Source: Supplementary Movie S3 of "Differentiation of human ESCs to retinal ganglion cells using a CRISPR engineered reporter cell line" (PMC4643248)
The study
The authors differentiate human embryonic stem cells towards retinal ganglion cells (RGCs) in adherent culture. They use an H7-derived line (A81-H7) in which a membrane-targeted mCherry is linked by P2A to the RGC marker gene BRN3B, so that mCherry+ cells can be isolated by FACS and characterised.

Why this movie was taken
It is part of the basic description of the sorted mCherry+ cells, at a later culture age than a companion movie started one day after sorting. Cultures were differentiated for 40 days, sorted, plated on Matrigel-coated plates in N2B27 medium with forskolin and CNTF, and kept 7 days before imaging. Single panel, phase contrast, greyscale; no fluorescence is shown, so mCherry cannot be seen here. 20x objective, EVOS system with a live cell chamber (37 °C, 5% CO2). One image every 30 min for 24 h (49 frames). No clock or scale bar is visible in the frames supplied.

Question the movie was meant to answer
How do the sorted cells and their neurites behave over a day, one week after sorting?

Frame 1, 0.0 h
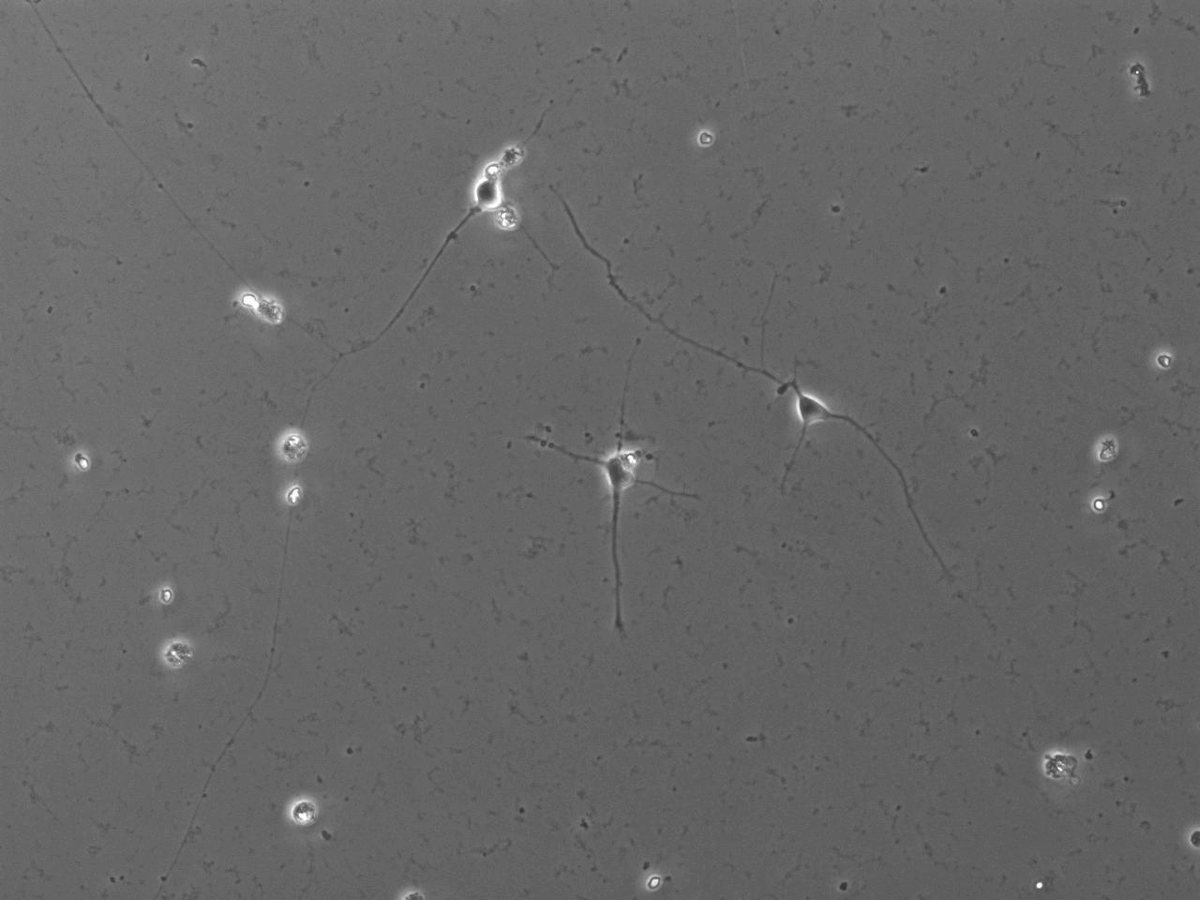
These are sorted human neurons one week after plating, sparse enough that each must live and extend processes with few neighbours, although fibres from cells outside the field already reach in. They were selected for BRN3B-linked mCherry, so they are presumptive retinal ganglion cells, although phase contrast cannot confirm identity or tell axon from dendrite. In such neurons generally, microtubule bundles support the neurite shaft and carry motor-driven cargo, while an actin-rich growth cone at the tip grips the matrix and steers. Here Matrigel supplies the adhesion, and forskolin (which raises cAMP) and CNTF supply survival and growth signals that target tissue would otherwise provide.

The surviving cells have already built polarised arbors. The right-hand neuron has two long, opposed main processes plus finer ones; the central neuron bears one thick process and several thin ones. The upper neuron's rounded soma sends out one long neurite, with a short process at its opposite pole and a thin side process. At a Y-shaped kink that neurite meets a fibre coming in from the upper left, and a thin fibre runs on from there far down the dish, so a physical contact exists before the day starts. Small swellings along the thin fibres could be cargo-filled varicosities or early degeneration, which one frame cannot separate. Many rounded, granular, neurite-free bodies are probably dead or dying cells, some lodged against somata and fibres. The coming day tests whether these arbors grow, retract or hold, and whether the somata move.

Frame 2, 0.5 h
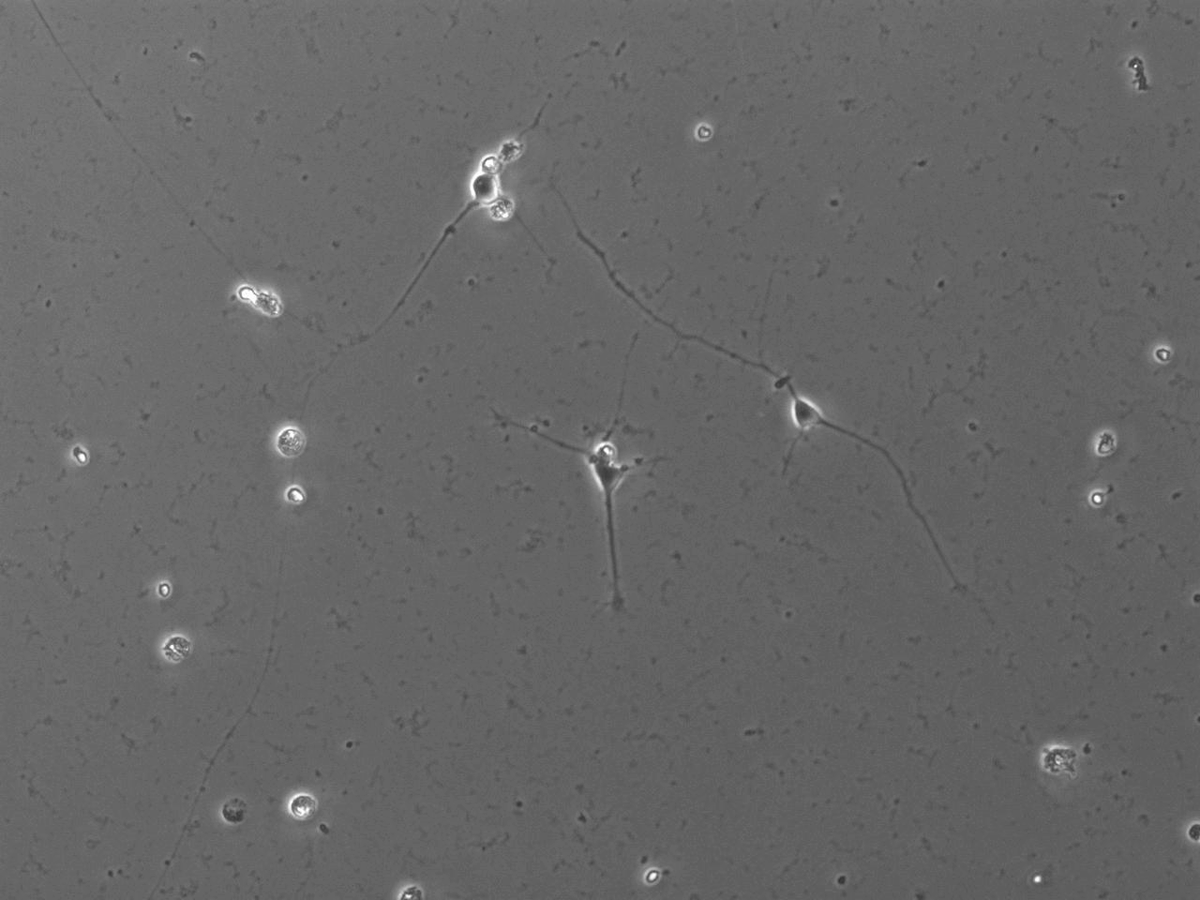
The central neuron is redistributing its arbor rather than growing everywhere: relative to the fixed background, its leftward process has lengthened and now ends in a small splayed tip, probably a growth cone with active actin. Meanwhile its thick process is slightly shorter, and the thin process opposite the growing one is no longer seen on its old path, with only a short process now at a different angle. Its soma has shifted slightly and become more triangular, with the thick process broadening at its base. This suggests adhesion and cytoskeletal tension are being rebalanced between processes, though competition for tubulin or membrane supply is only a guess.

The right-hand neuron keeps both main processes, its soma edging toward the lower one. The fading of its finest fibres and upper tip could be partly focus. The upper neuron holds its shape and its main neurite, so neurons in the same medium differ in activity. A rounded body newly present at lower left probably settled from the medium.

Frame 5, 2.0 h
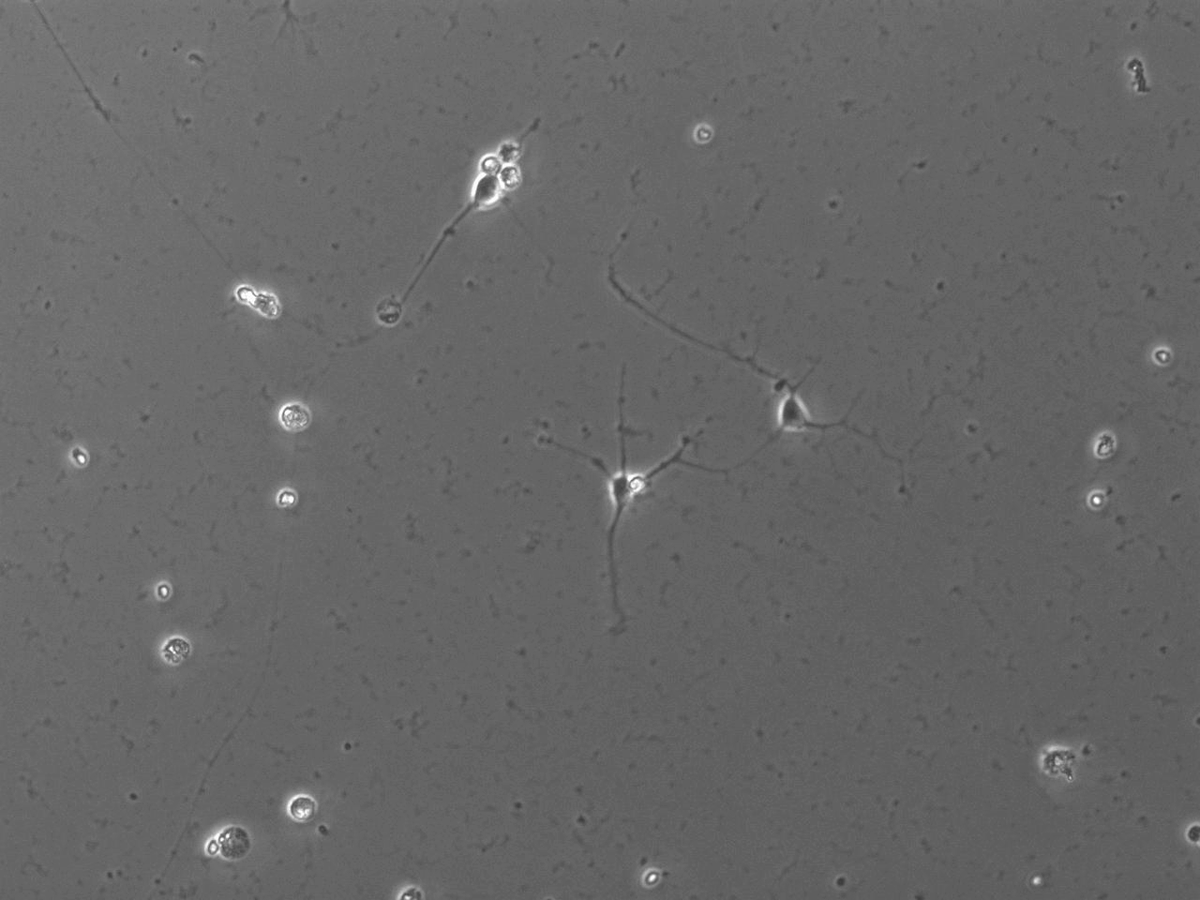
The arbors are remodelling by exchange, with some processes collapsing as others grow. The right-hand neuron has withdrawn both main processes: the upper shortened steadily, while the lower held for the first half hour, became thin and kinked, then pulled well back. Meanwhile fine new branches appeared near its soma. Probably the distal tips lost adhesion while actomyosin tension and microtubule loss shortened the shafts; a living soma sprouting again argues against simple degeneration.

The central neuron's leftward growth proved transient: it peaked at 1 h, then retracted. Its opposite process lengthened and forked, one branch now meeting or nearly meeting a fine process from the right-hand neuron, with no sign whether a junction has formed. Its soma moved that way mostly in the last half hour, perhaps pulled by unequal tension.

The upper neuron stays put; the round body on its neurite appeared fully formed by 1 h, so it is more likely a stray cell than a swelling. A splayed, growth-cone-like tip has entered at the upper edge.

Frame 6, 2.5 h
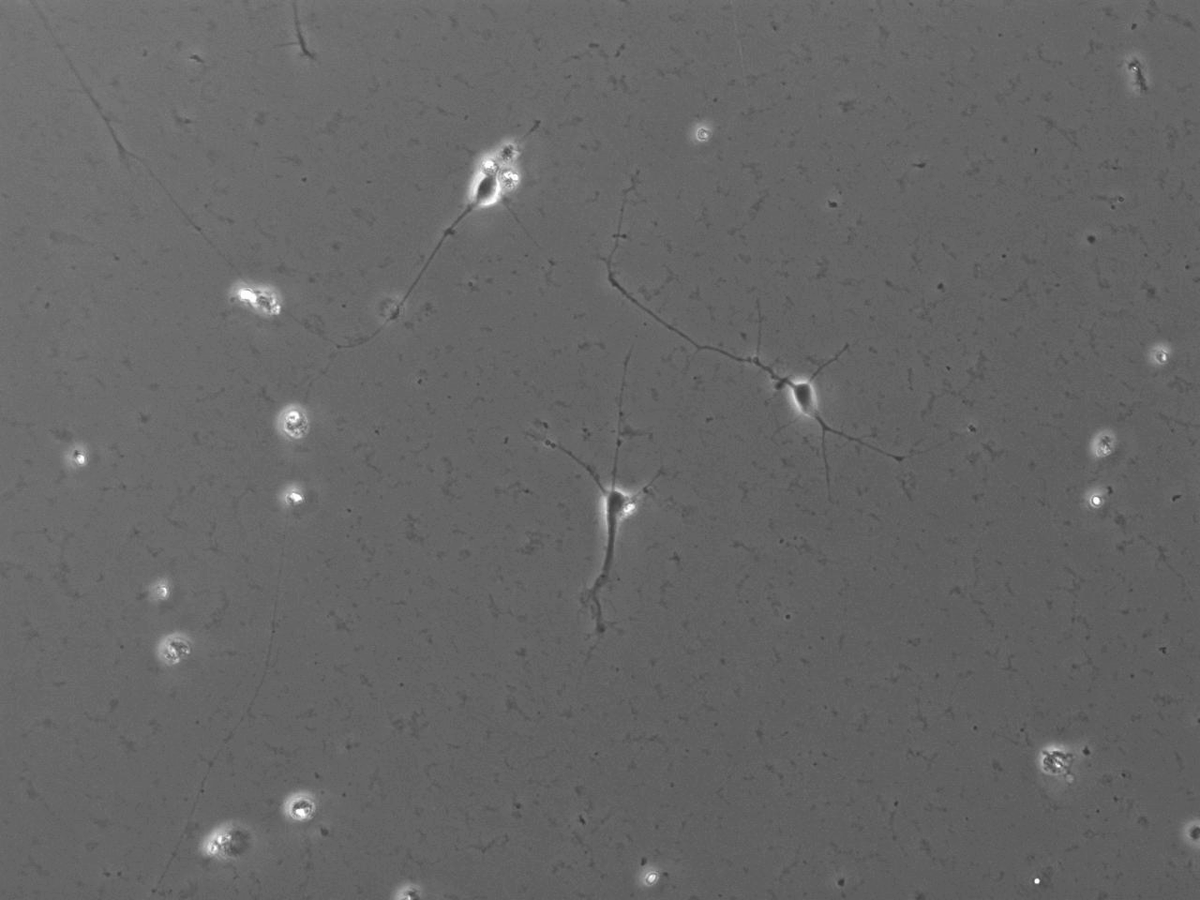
The contact between the central and right-hand neurons has not lasted. The central neuron's forked process has collapsed to a short, thin remnant, and the right-hand neuron's facing process is barely visible. Both somata have shifted apart, perhaps because losing these anchors left other processes to dominate the pull.

The central neuron's soma now moves toward its thick process, which has broadened and ends in a wider, irregular growth cone, probably with stronger adhesion and more microtubules. The right-hand neuron has sprouted a downward branch and lengthened a short process on the side of its soma away from the central neuron. A fine side branch shows again on its upper process, where one stood at the start, and that process's tip also reaches farther, so the cell is rebuilding rather than degenerating. Sharper focus on the fibres exaggerates some of this and may have inflated the earlier withdrawal.

The growth cone at the upper edge has advanced, trailing a shaft. A thickening on the upper-left fibre has also moved along it, either a growth cone following that fibre or transported material. The upper neuron holds its soma position.

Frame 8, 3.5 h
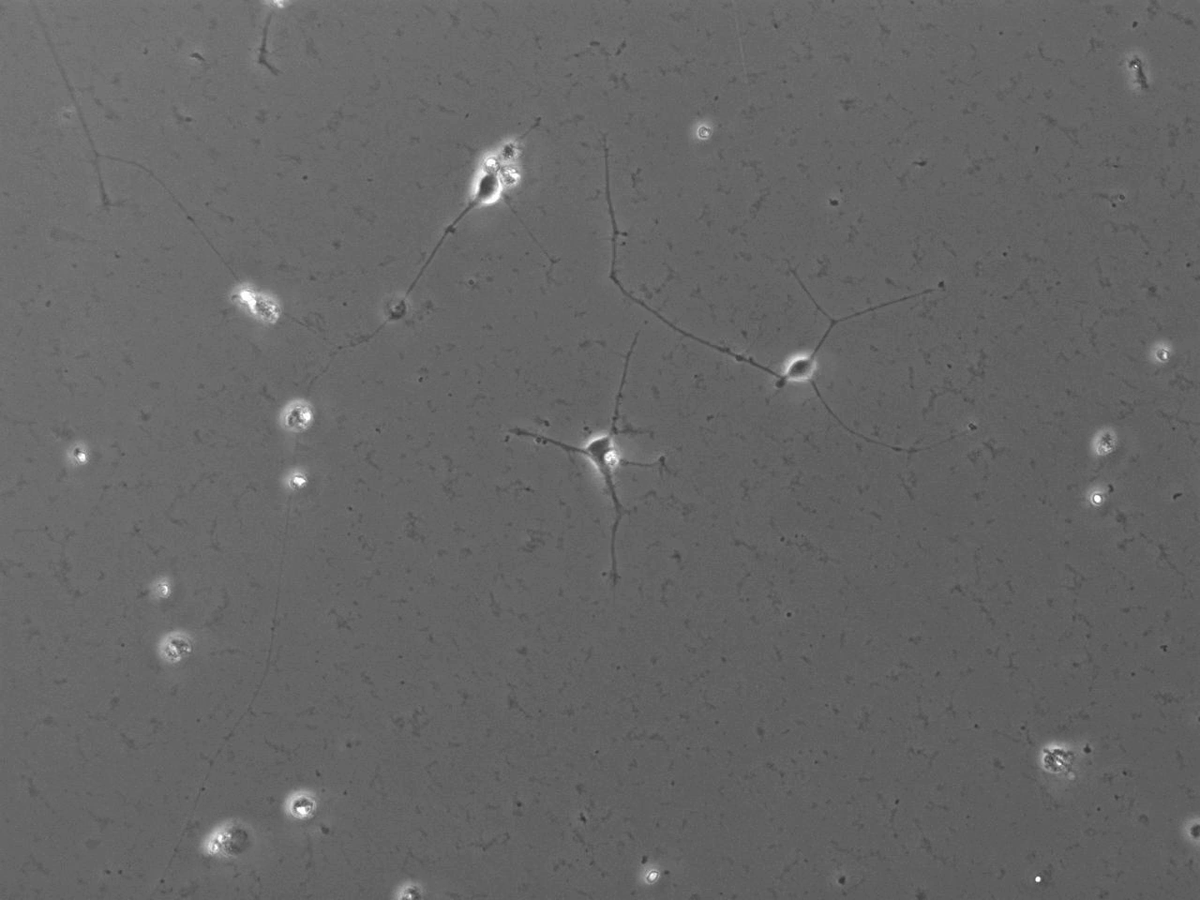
The central neuron has reversed: its soma now travels away from the thick process, most of the move coming in the first half hour, while that process thins and its tip withdraws. This overturns my suggestion that its broad growth cone was gaining strong adhesion. The leftward process then thickens from the base outward, so microtubules and cytoplasm are probably being reallocated to it, with the soma following the changed balance of tension.

The right-hand neuron has dropped its new downward branch and most of the side branch, while the short process on the opposite side of its soma forked and extended steadily. Its soma shifted toward that growing process and reoriented, and its long upper process also reached farther.

On the upper-left fibre, the thickening has left the old track on its own shaft, favouring a growth cone over transported cargo; the thin fibre beside it now bows. At the upper edge, the growth cone withdrew, then re-extended, followed by a bright body that may be its soma.

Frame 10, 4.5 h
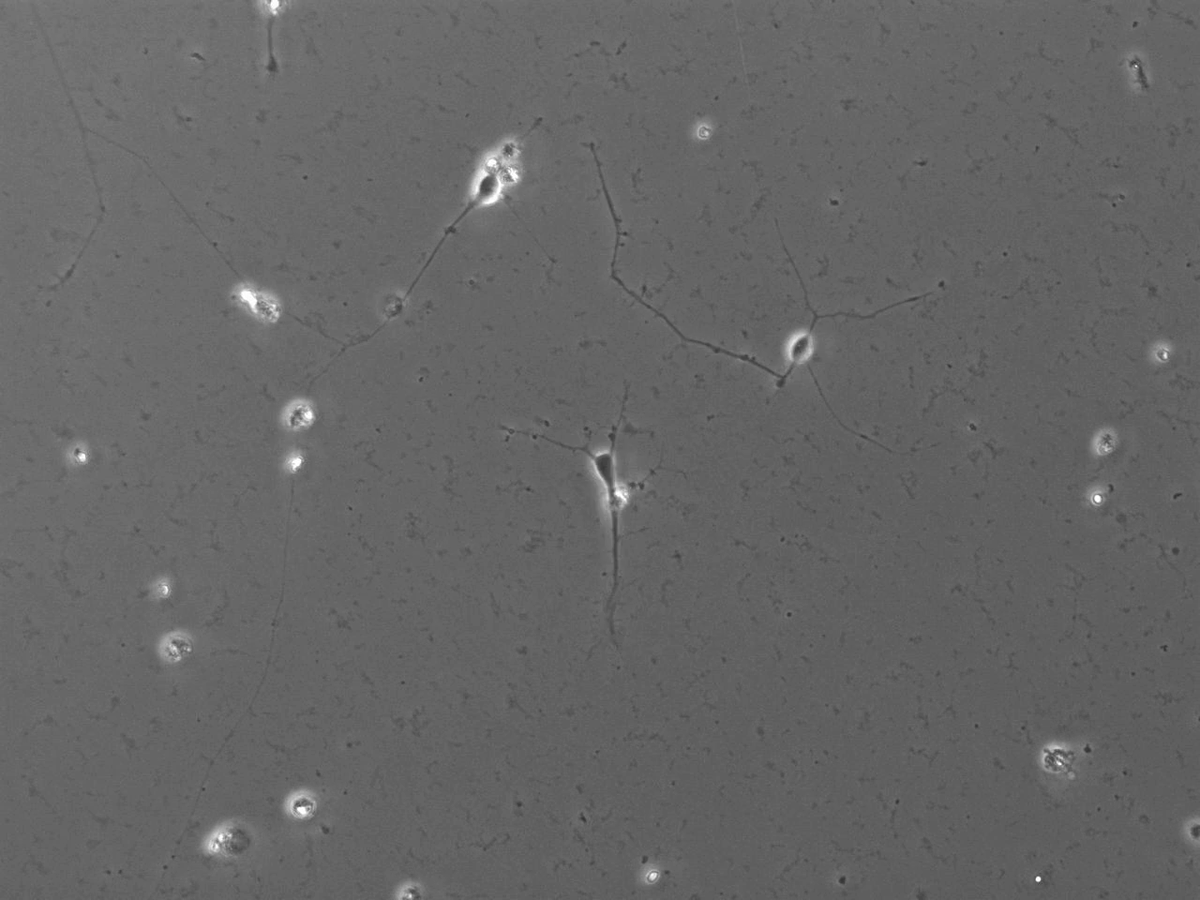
The central neuron now commits to its downward process. Its tip advances, faster in the second half hour, into fine splayed extensions, while the shaft kinks, then straightens and thickens. The soma stretches into it, carrying the attached granular body along. The upward and short right processes withdraw, mostly in the first half hour. The leftward shaft thins although its tip stays put, so the thickening I read as reallocation was short-lived. Cytoplasm and microtubules are probably shifting to whichever process bears most tension, with the soma dragged after.

In the right-hand neuron, one fork branch lengthens and straightens while its sister extends, then shortens and bends. The branch point moves toward the first, as expected if branches pull against each other. The soma moves up to the fork, leaving the long process's knobbed base anchored.

The upper-left growth cone advances, then turns sharply, and the bowed fibre straightens as their junction slides along the shaft. The upper neuron's soma stays put.

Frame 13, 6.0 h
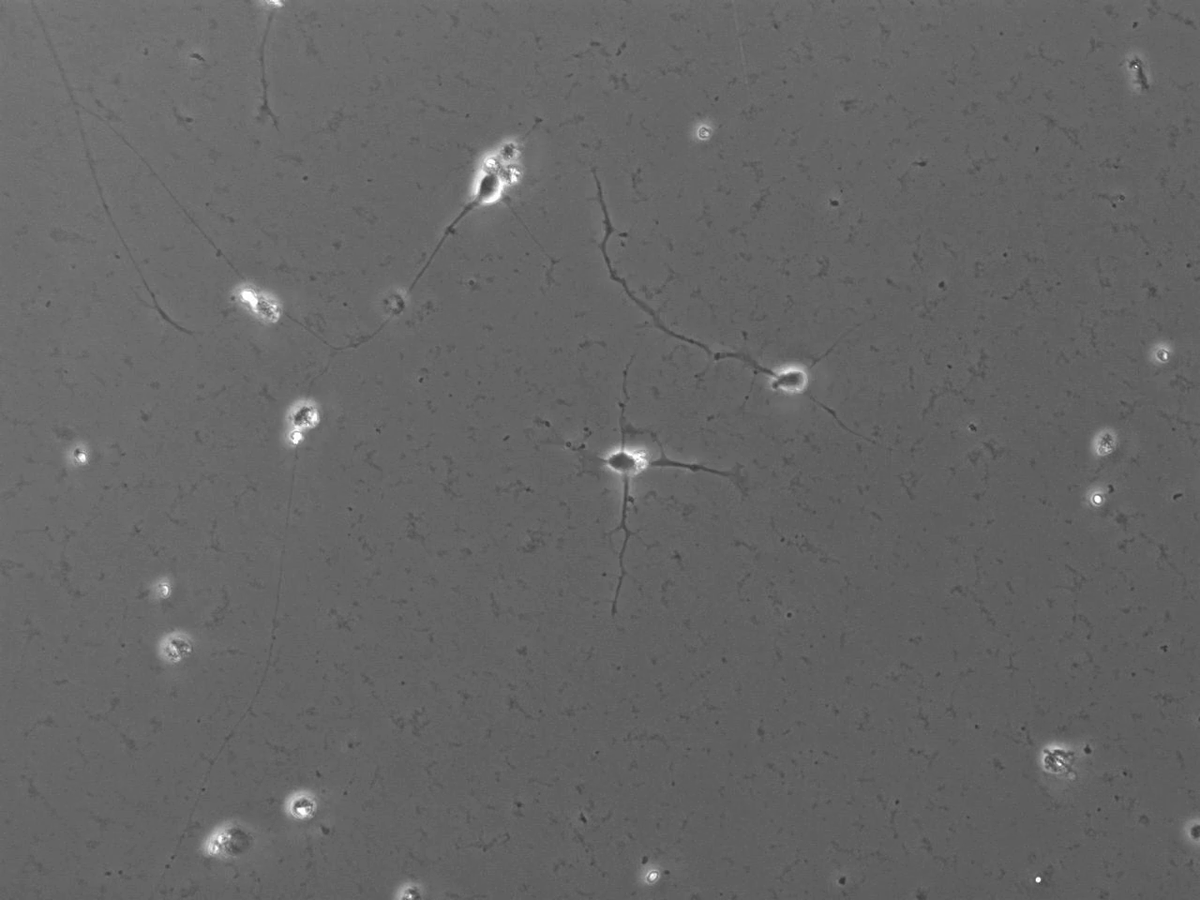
The central neuron did not commit downward as I proposed; its dominant process has switched again. The downward process branched, formed a broad web at the fork, then withdrew its tip by about 5.5 h. A thin process shot out to the right over the same half hour, then thickened behind a splayed growth cone. Only then did the leftward process collapse, leaving granules that may be shed fragments, while the soma moved toward the new process. Extension came before thickening and soma movement, suggesting that actin-led exploration is followed by microtubule entry and then traction.

The right-hand neuron's forked side collapsed. The branch that had lengthened and straightened went first, within an hour, and its shortened sister outlasted it as a thinning strand, so winning length did not make a branch stable. The soma slid back to the knobbed base. The long process straightened its bends and thickened near the soma, consistent with a tension shift.

The upper-left growth cone lost its turned segment by 5.0 h, then regrew from near the bend in a new direction. At the upper edge, the process lengthened and its tip splayed while the bright body edged out of view, so this is true outgrowth rather than the whole cell advancing.

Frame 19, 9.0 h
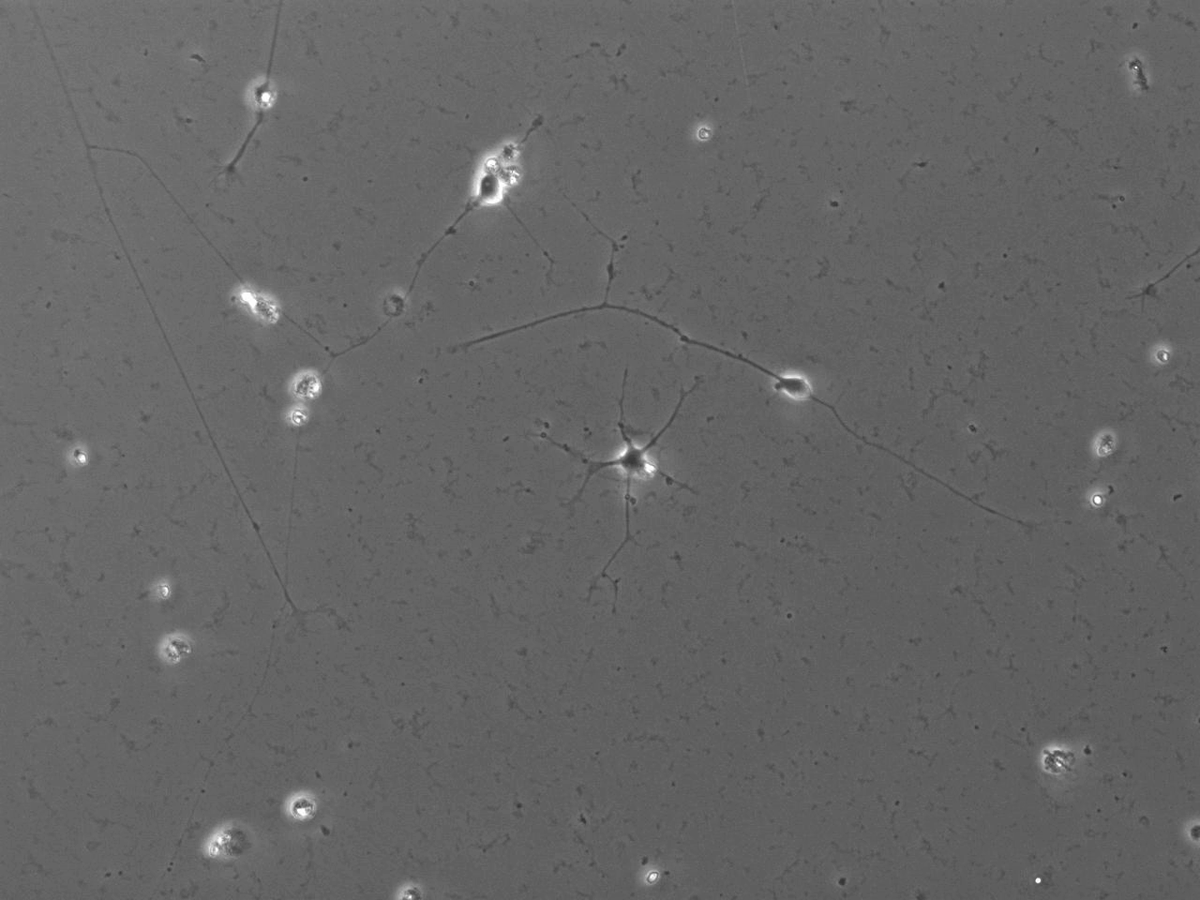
The right-hand neuron has rerouted its long process and elongated at both ends. A side branch sprouted from a bend by 6.5 h and then extended. The old distal segment thinned to a side twig while the parent shaft arched into line with the branch, so microtubules and tension probably shifted to it. The opposite process lengthened and thickened behind its tip, yet the soma barely moved, as expected if the two pulls balance.

At 6.5 h a fine process from this neuron's base reached a bead on the central neuron's rightward process. By 7.0 h it had recoiled to a stub, and the contacted process had bent, so this second contact between the two cells also failed within about half an hour. The central neuron kept that rightward process, thinned, until 7.5 h and lost most of it by 8.0 h, as a new oblique one thickened. It became multipolar with little net soma movement. Its leftward process runs again through the granules, weakening my idea that they were shed fragments.

The upper neuron's soma stayed put, but its thin side process kinked at 7.0 h and then straightened and thickened. The upper-left growth cone first retracted sharply, then regrew, fastest after 8.0 h; it now touches or nearly touches the thin fibre that runs down from the upper neuron's kink.

At the upper edge, the bright presumptive soma followed its leading process in steps, leaving a trailing process: the whole cell is migrating, contrary to my last note. Another growth cone has entered from the right.

